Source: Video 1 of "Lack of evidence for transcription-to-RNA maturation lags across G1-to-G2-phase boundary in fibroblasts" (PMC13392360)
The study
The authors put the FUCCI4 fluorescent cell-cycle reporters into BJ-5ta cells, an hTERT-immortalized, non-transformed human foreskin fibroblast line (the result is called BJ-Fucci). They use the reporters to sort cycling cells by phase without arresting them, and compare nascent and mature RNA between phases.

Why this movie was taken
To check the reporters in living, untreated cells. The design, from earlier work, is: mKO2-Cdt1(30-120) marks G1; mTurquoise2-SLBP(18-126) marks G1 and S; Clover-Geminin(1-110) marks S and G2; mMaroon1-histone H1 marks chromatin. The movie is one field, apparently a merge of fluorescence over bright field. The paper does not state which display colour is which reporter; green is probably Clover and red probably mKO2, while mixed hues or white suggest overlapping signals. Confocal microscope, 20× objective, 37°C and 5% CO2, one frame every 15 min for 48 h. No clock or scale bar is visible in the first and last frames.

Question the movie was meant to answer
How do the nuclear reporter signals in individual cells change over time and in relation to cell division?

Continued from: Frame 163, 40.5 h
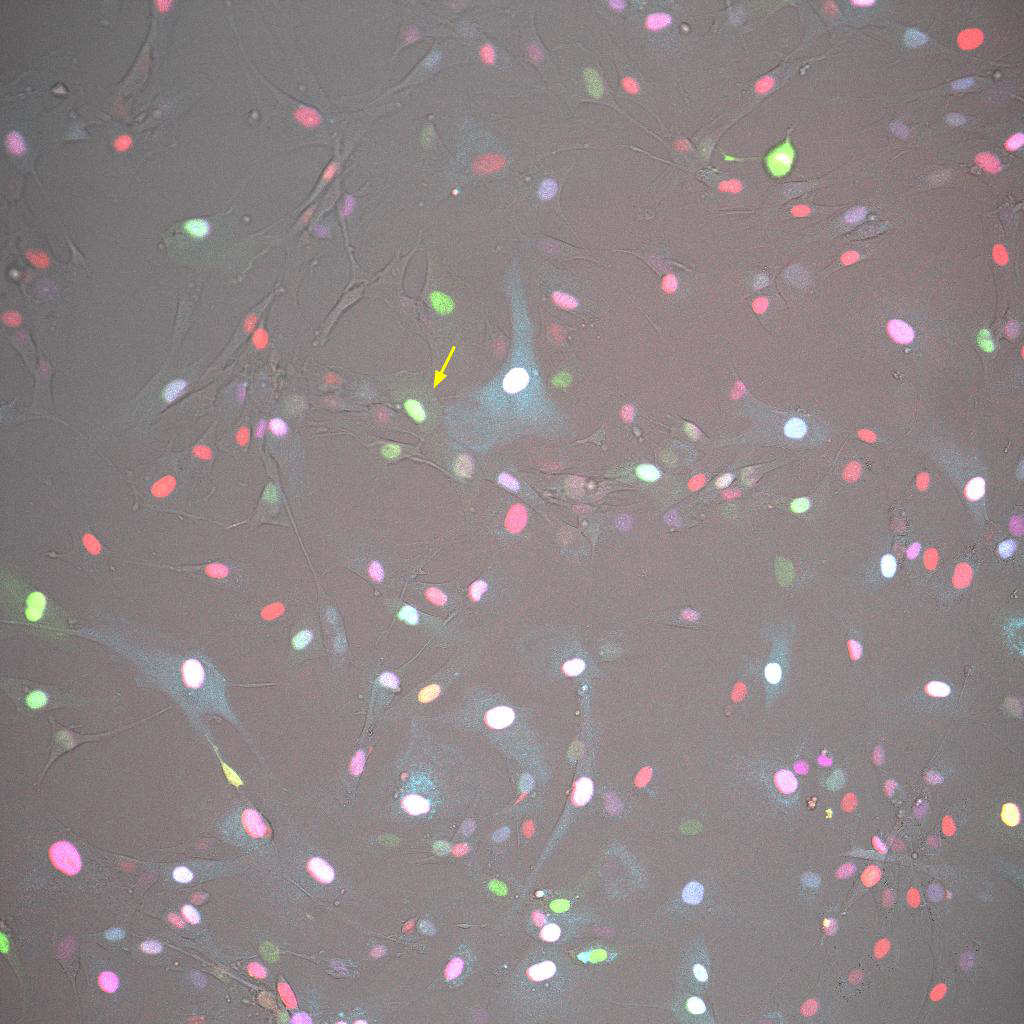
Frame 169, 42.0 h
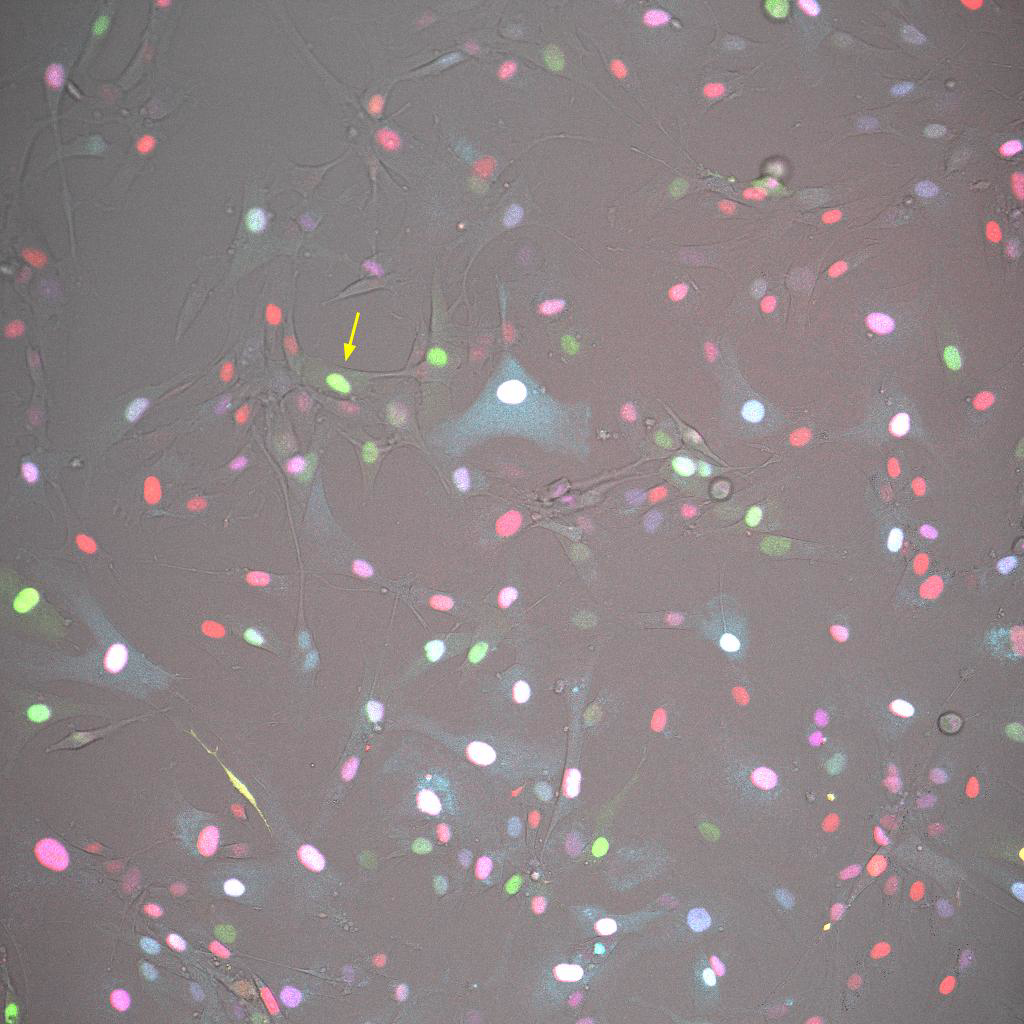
The G1/S switch runs to completion in the central-lower nucleus that showed Cdt1-Geminin overlap at 40.5 h. Its probable Cdt1 signal stays high until about 41.0 h and has fallen by more than half at 41.5 h, leaving a Geminin-dominated nucleus. Neighbouring Cdt1-rich nuclei keep their signal, so bleaching is unlikely; Skp2-directed Cdt1 destruction in S phase would explain the loss. The visible clearance takes about half an hour, but only after hours of Geminin build-up. The nucleus shows little SLBP, probably because that reporter is weakly expressed here.

The fibroblast that entered mitosis by 40.2 h stays round and Geminin-filled until about 41.5 h, dims by 41.8 h and has largely lost Geminin by 42.0 h. This is slower than most earlier mitoses, perhaps because spindle-checkpoint release was delayed; separate daughters are not yet clear.

The arrowed daughter, about 14.5 h old, has lost most of its probable SLBP since 39.5 h, passing the midpoint near 41 h, while Geminin stays maximal. This is the best-timed S-to-G2 transition so far. The severed lower-left strand keeps its signal without dividing, as an isolated piece of cytoplasm would.

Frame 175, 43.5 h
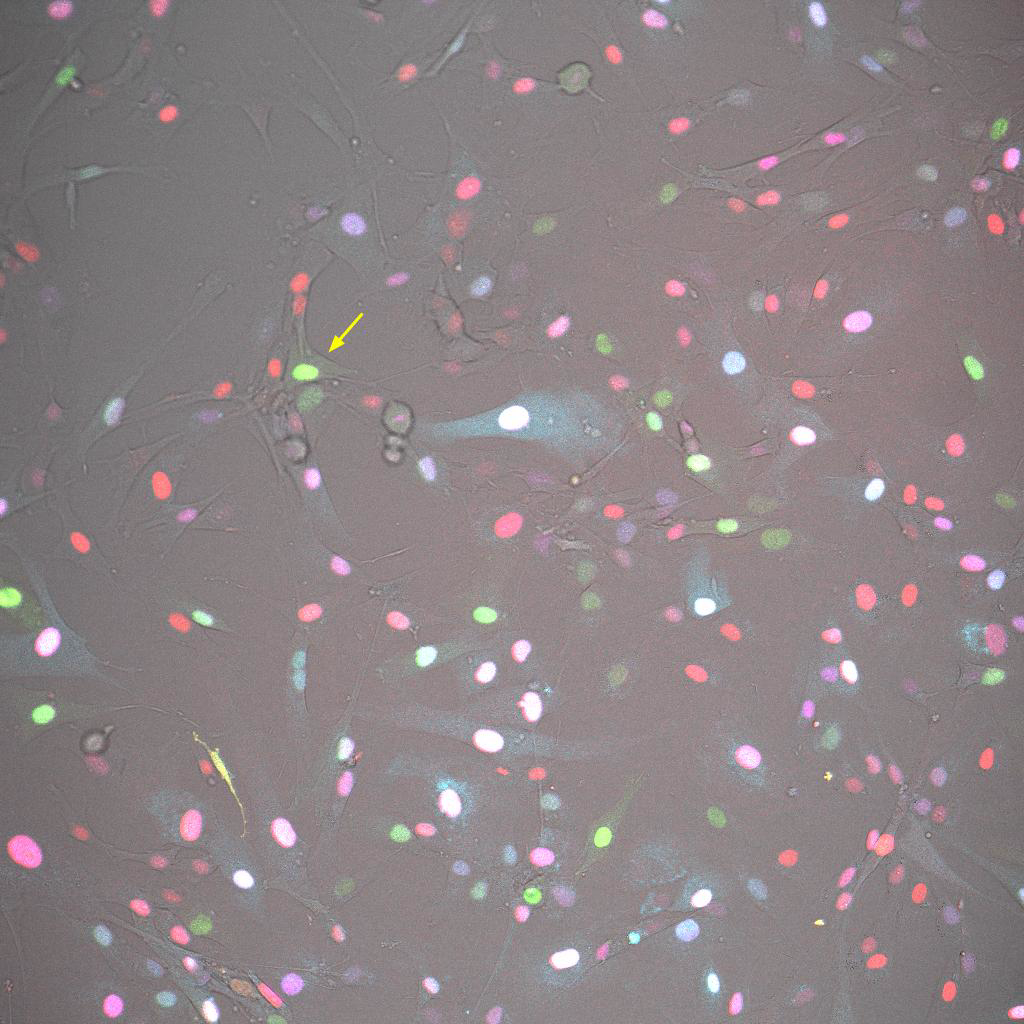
Another cluster of mitoses repeats Geminin release, then destruction. Near the arrowed daughter, a Geminin-positive nucleus is intact at 42.2 h. Geminin fills its cell by 42.5 h, fades by 43.0 h and is gone from a doublet at 43.2 h, whose daughters are flattening at 43.5 h. A fainter cell in the right-central cluster is filled at 42.2 h, round at 42.5-42.8 h and a doublet by 43.0 h. Just below the first division, two more dim Geminin-positive cells are filled at 43.0 h; at 43.5 h a round cell with visible chromatin lies beside a small doublet. Near the top, another rounds up with its Geminin still present.

The slow mitosis of 42.0 h probably succeeded, since two separating, Geminin-free nuclei now lie there.

The arrowed daughter, nearly 16 h old, stays strongly Geminin-positive with an intact nucleus, consistent with G2. The large central fibroblast polarizes into a tailed, migrating shape without changing its reporter overlap, so motility need not accompany phase change.

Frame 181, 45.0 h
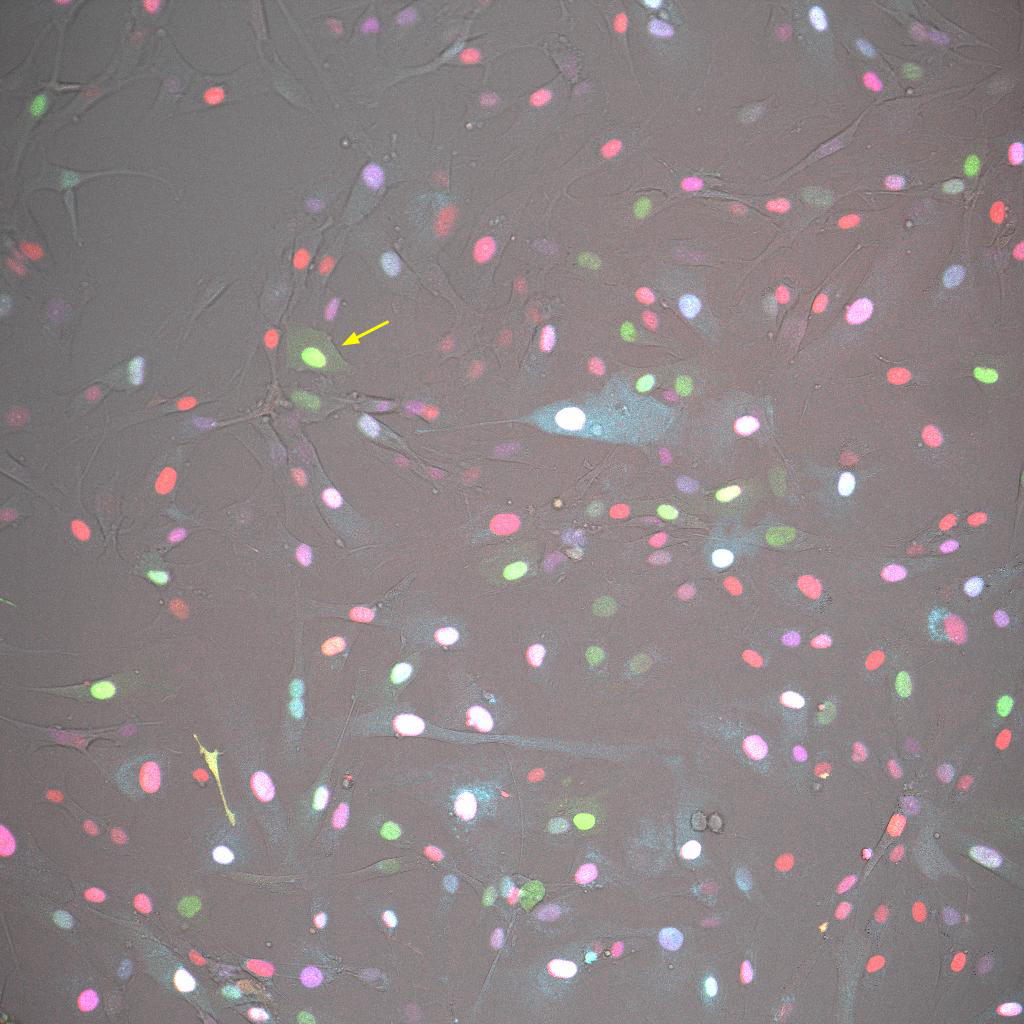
Mitoses carry through to early G1 while other cells finish S phase. The round cell below the first division of 43.5 h becomes a doublet by about 44.0 h and, like the doublet beside it, has flattened by 44.2 h. The rounded cell near the top loses its remaining Geminin and divides by 44.0 h. A lower-left round cell leaves two flat, Geminin-free daughters. Lower right, a dim cell rounds by 44.5 h and is a doublet at 45.0 h. At the left edge, Geminin fills another cell at 44.0 h, before it leaves the field.

In the right-central cluster, one pale Geminin-positive nucleus finishes turning Geminin-weighted by about 44.0 h, after a gradual fall of probable SLBP that began near 42.3 h, consistent with the S-to-G2 transition; very bright overlap neighbours do not change.

The arrowed daughter, now 17.5 h old, spreads and shows faint Geminin in its cytoplasm. Its nucleus remains sharp and much brighter, so the envelope is probably intact, and its probable SLBP stays at the low level reached by about 42.5 h, so the cell is still in G2.

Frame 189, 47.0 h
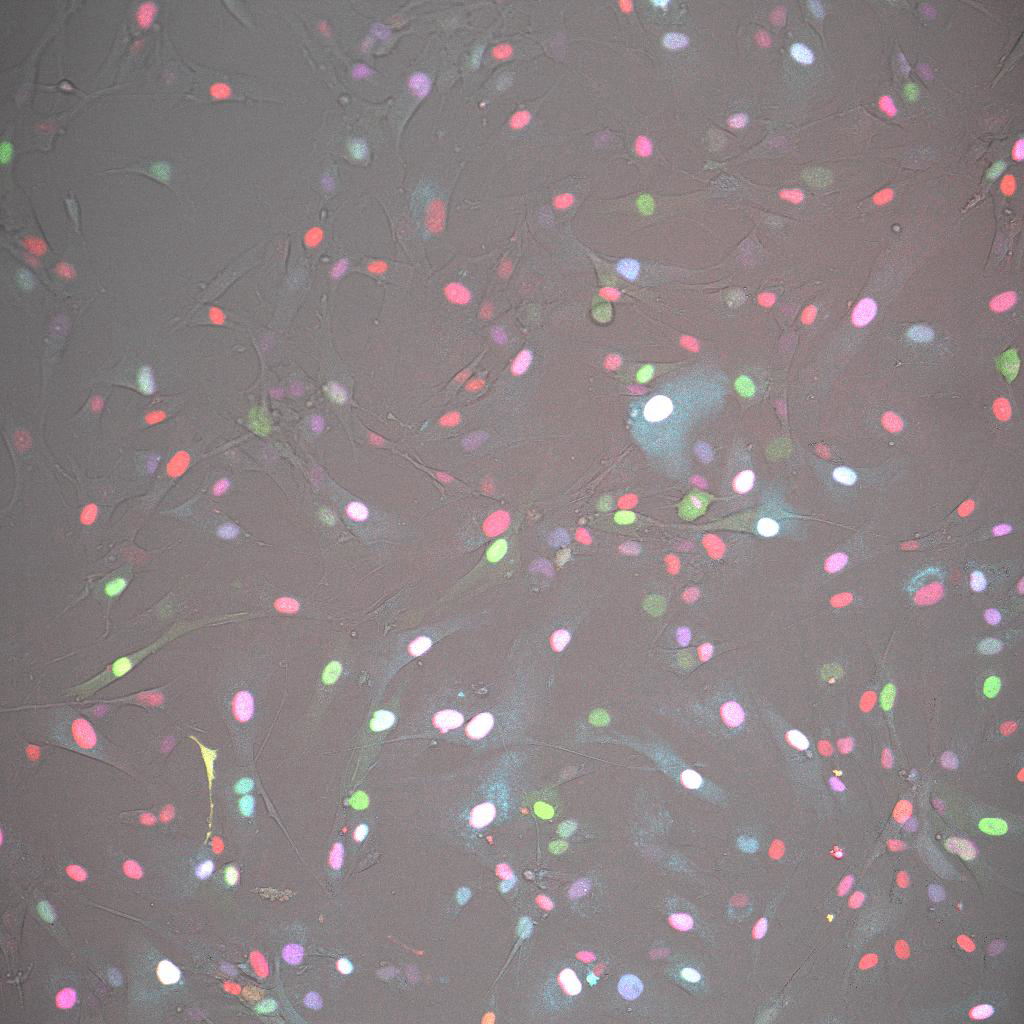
The arrowed daughter completes a full cell cycle about 18.5 h after its birth, so the reporters now time one fibroblast from division to division. Its nucleus is intact at 45.0 h. Geminin fills the cell by 45.2 h, and it is round at 45.5 h and still Geminin-filled around condensed chromatin at 45.8 h, but Geminin is gone from a doublet at 46.0 h. Taking the earlier Cdt1-to-Geminin change near 34 h and the midpoint of SLBP loss near 41 h as phase boundaries, G1 and S each lasted about 6.5-7 h and G2 about 4 h. Small nuclei with probable H1 signal now lie there, beside a dimmer Geminin-positive neighbour whose signal is still confined to a compact nucleus.

Below centre-left, a probable Cdt1-rich overlap nucleus becomes Geminin-dominated over about 2 h, consistent with Cdt1 destruction in S phase.

In the right-central cluster, the nucleus that lost probable SLBP by 44 h enters mitosis. By 46.8 h Geminin fills its cell while the other signal stays on condensed chromatin, so part of the earlier overlap was probably H1, not Cdt1. A right-edge cell floods by 47.0 h.

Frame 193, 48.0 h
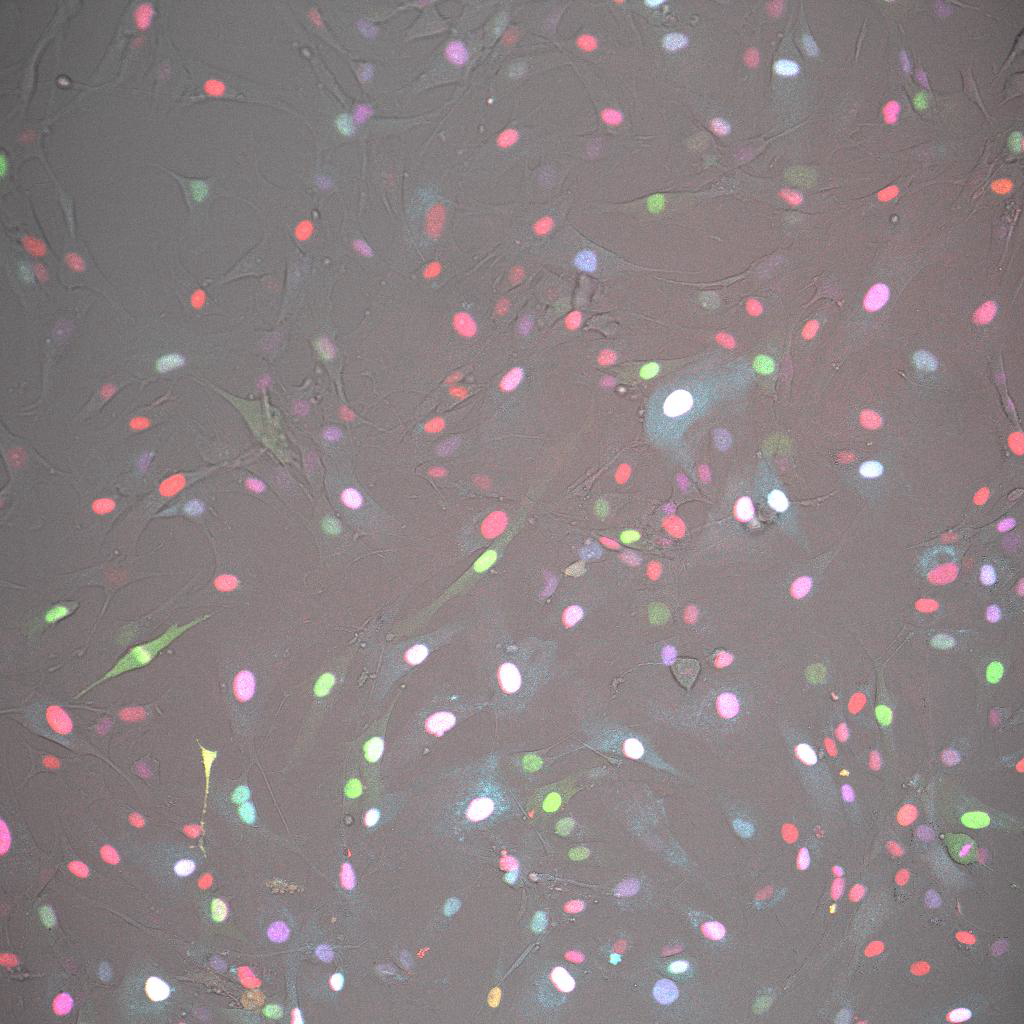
The population is still dividing asynchronously at 48 h, and neighbouring cells show successive steps of Geminin release and destruction. In the right-central cluster, the cell with condensed chromatin at 47.0 h becomes a Geminin-poor doublet by 47.2 h. Its daughters are flattening by 47.5 h and keep small nuclei with probable H1 signal, supporting H1 as part of the earlier overlap. The spindle-shaped cell beside it rounds with dim Geminin by 47.2 h and stays round to 47.8 h. By 48.0 h it is irregular and mostly Geminin-free, probably dividing. The flooded right-edge cell also divides, leaving spreading, Geminin-poor cells.

Other cells are just entering mitosis. At lower right, Geminin fills a cell by 47.8 h, and at 48.0 h it surrounds a bar of probable H1, suggesting a metaphase plate with APC/C still restrained. The left-hand spindle fibroblast, intact through 47.8 h, floods within one frame. So does the dim neighbour of the arrowed cell's daughters: its Geminin is nuclear to 47.8 h and fills a star-shaped cell at 48.0 h.

Most interphase nuclei keep their mixtures, consistent with slower G1/S and S/G2 switches.

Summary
BJ-Fucci fibroblasts cycle asynchronously for 48 h, and regulated protein destruction makes their reporters switch. In other work, APC/C-Cdh1 keeps Geminin low in G1 and SCF-Skp2 removes the Cdt1 fragment (PMC10958192), and SLBP is degraded as S phase ends (PMC3764509). Here, probable Cdt1-rich nuclei accumulate Geminin for 2-3 h before Cdt1 falls, within 30-45 min once visible (18.5-19.2 h, 41.0-41.5 h). Some Geminin-rich nuclei then lose probable SLBP over 1-3 h, and Geminin floods the cell about 2-4.5 h after the midpoint of that loss (0-5.2 h, 21-25.8 h, 37-40.2 h, 42.3-46.8 h). At mitosis, Geminin fills the cell within one 15-min frame as the nuclear envelope opens, survives to an apparent metaphase plate, and then usually vanishes within 15-30 min, as expected from APC/C activity. Probable H1 stays on chromatin (21.0-22.0 h, 32.2-33.0 h). Two mitoses took about 2 h (15.2-17.5 h, 40.2-42.2 h). The arrowed cell, born by 27.5 h, turned Geminin-positive from 34 h, passed the midpoint of SLBP loss near 41 h and divided by 46.0 h, an 18.5-h cycle. Detectable nuclei roughly doubled from 8 to 48 h, less than an 18-h cycle in every cell would give, so many cells are probably slow or quiescent, although migration and dim cells affect the count.

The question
The movie answers this largely. Geminin's behaviour is clear: it rises during interphase, is released at mitotic entry and is absent from daughters, repeatedly (21.0-22.0 h, 32.0-33.0 h, 45.0-46.0 h). Cdt1 loss after hours of Geminin build-up is well supported at 15.8-19.2 h and 38.5-41.5 h. SLBP loss before mitosis is probable, best timed in the arrowed cell (39.5-42.5 h) and at 37-40.2 h; unchanged bright neighbours argue against bleaching. New daughters show H1 alone, and in the arrowed one SLBP reappears after about 2.5-3 h. However, the brightest nuclei are clipped on display, Cdt1 and H1 separate poorly once SLBP is present, expression varies, and no independent DNA-synthesis marker is present. One cell stayed Geminin-positive for 15 h without visible SLBP, so exact G1, S and G2 boundaries remain inferred.

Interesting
1. A large, very bright fibroblast with cytoplasmic haze apparently keeps its overlap from about 18 to 48 h without dividing, although it migrates. It could be polyploid, senescent, or slowed by excess reporter. The absence of division is fairly clear; display clipping could hide reporter changes, and the cause is unknown. Measure DNA content, EdU incorporation and p21 against reporter level.

2. Two nuclei sharing one cell body switched together from the G1-like to the Geminin-positive state (near 6.5 h), lost SLBP together (12-14 h), and entered one mitosis that left two daughters (15.2-17.5 h). A binucleate cell may pool its chromosomes on one spindle, making tetraploid daughters, and its long round phase might reflect slower chromosome alignment. I am fairly confident that it was one cell, less so about ploidy. Track a membrane marker and count chromosomes.

3. Neighbouring, possibly sister, cells often change phase or divide nearly together, within about 15 min at 36 h but nearly an hour apart at 24-26 h. Inherited regulators could set the timing. Kinship is mostly inferred, so confidence is modest. Trace lineages and compare sister correlations with unrelated neighbours, then measure or perturb maternal p21 or cyclin D.

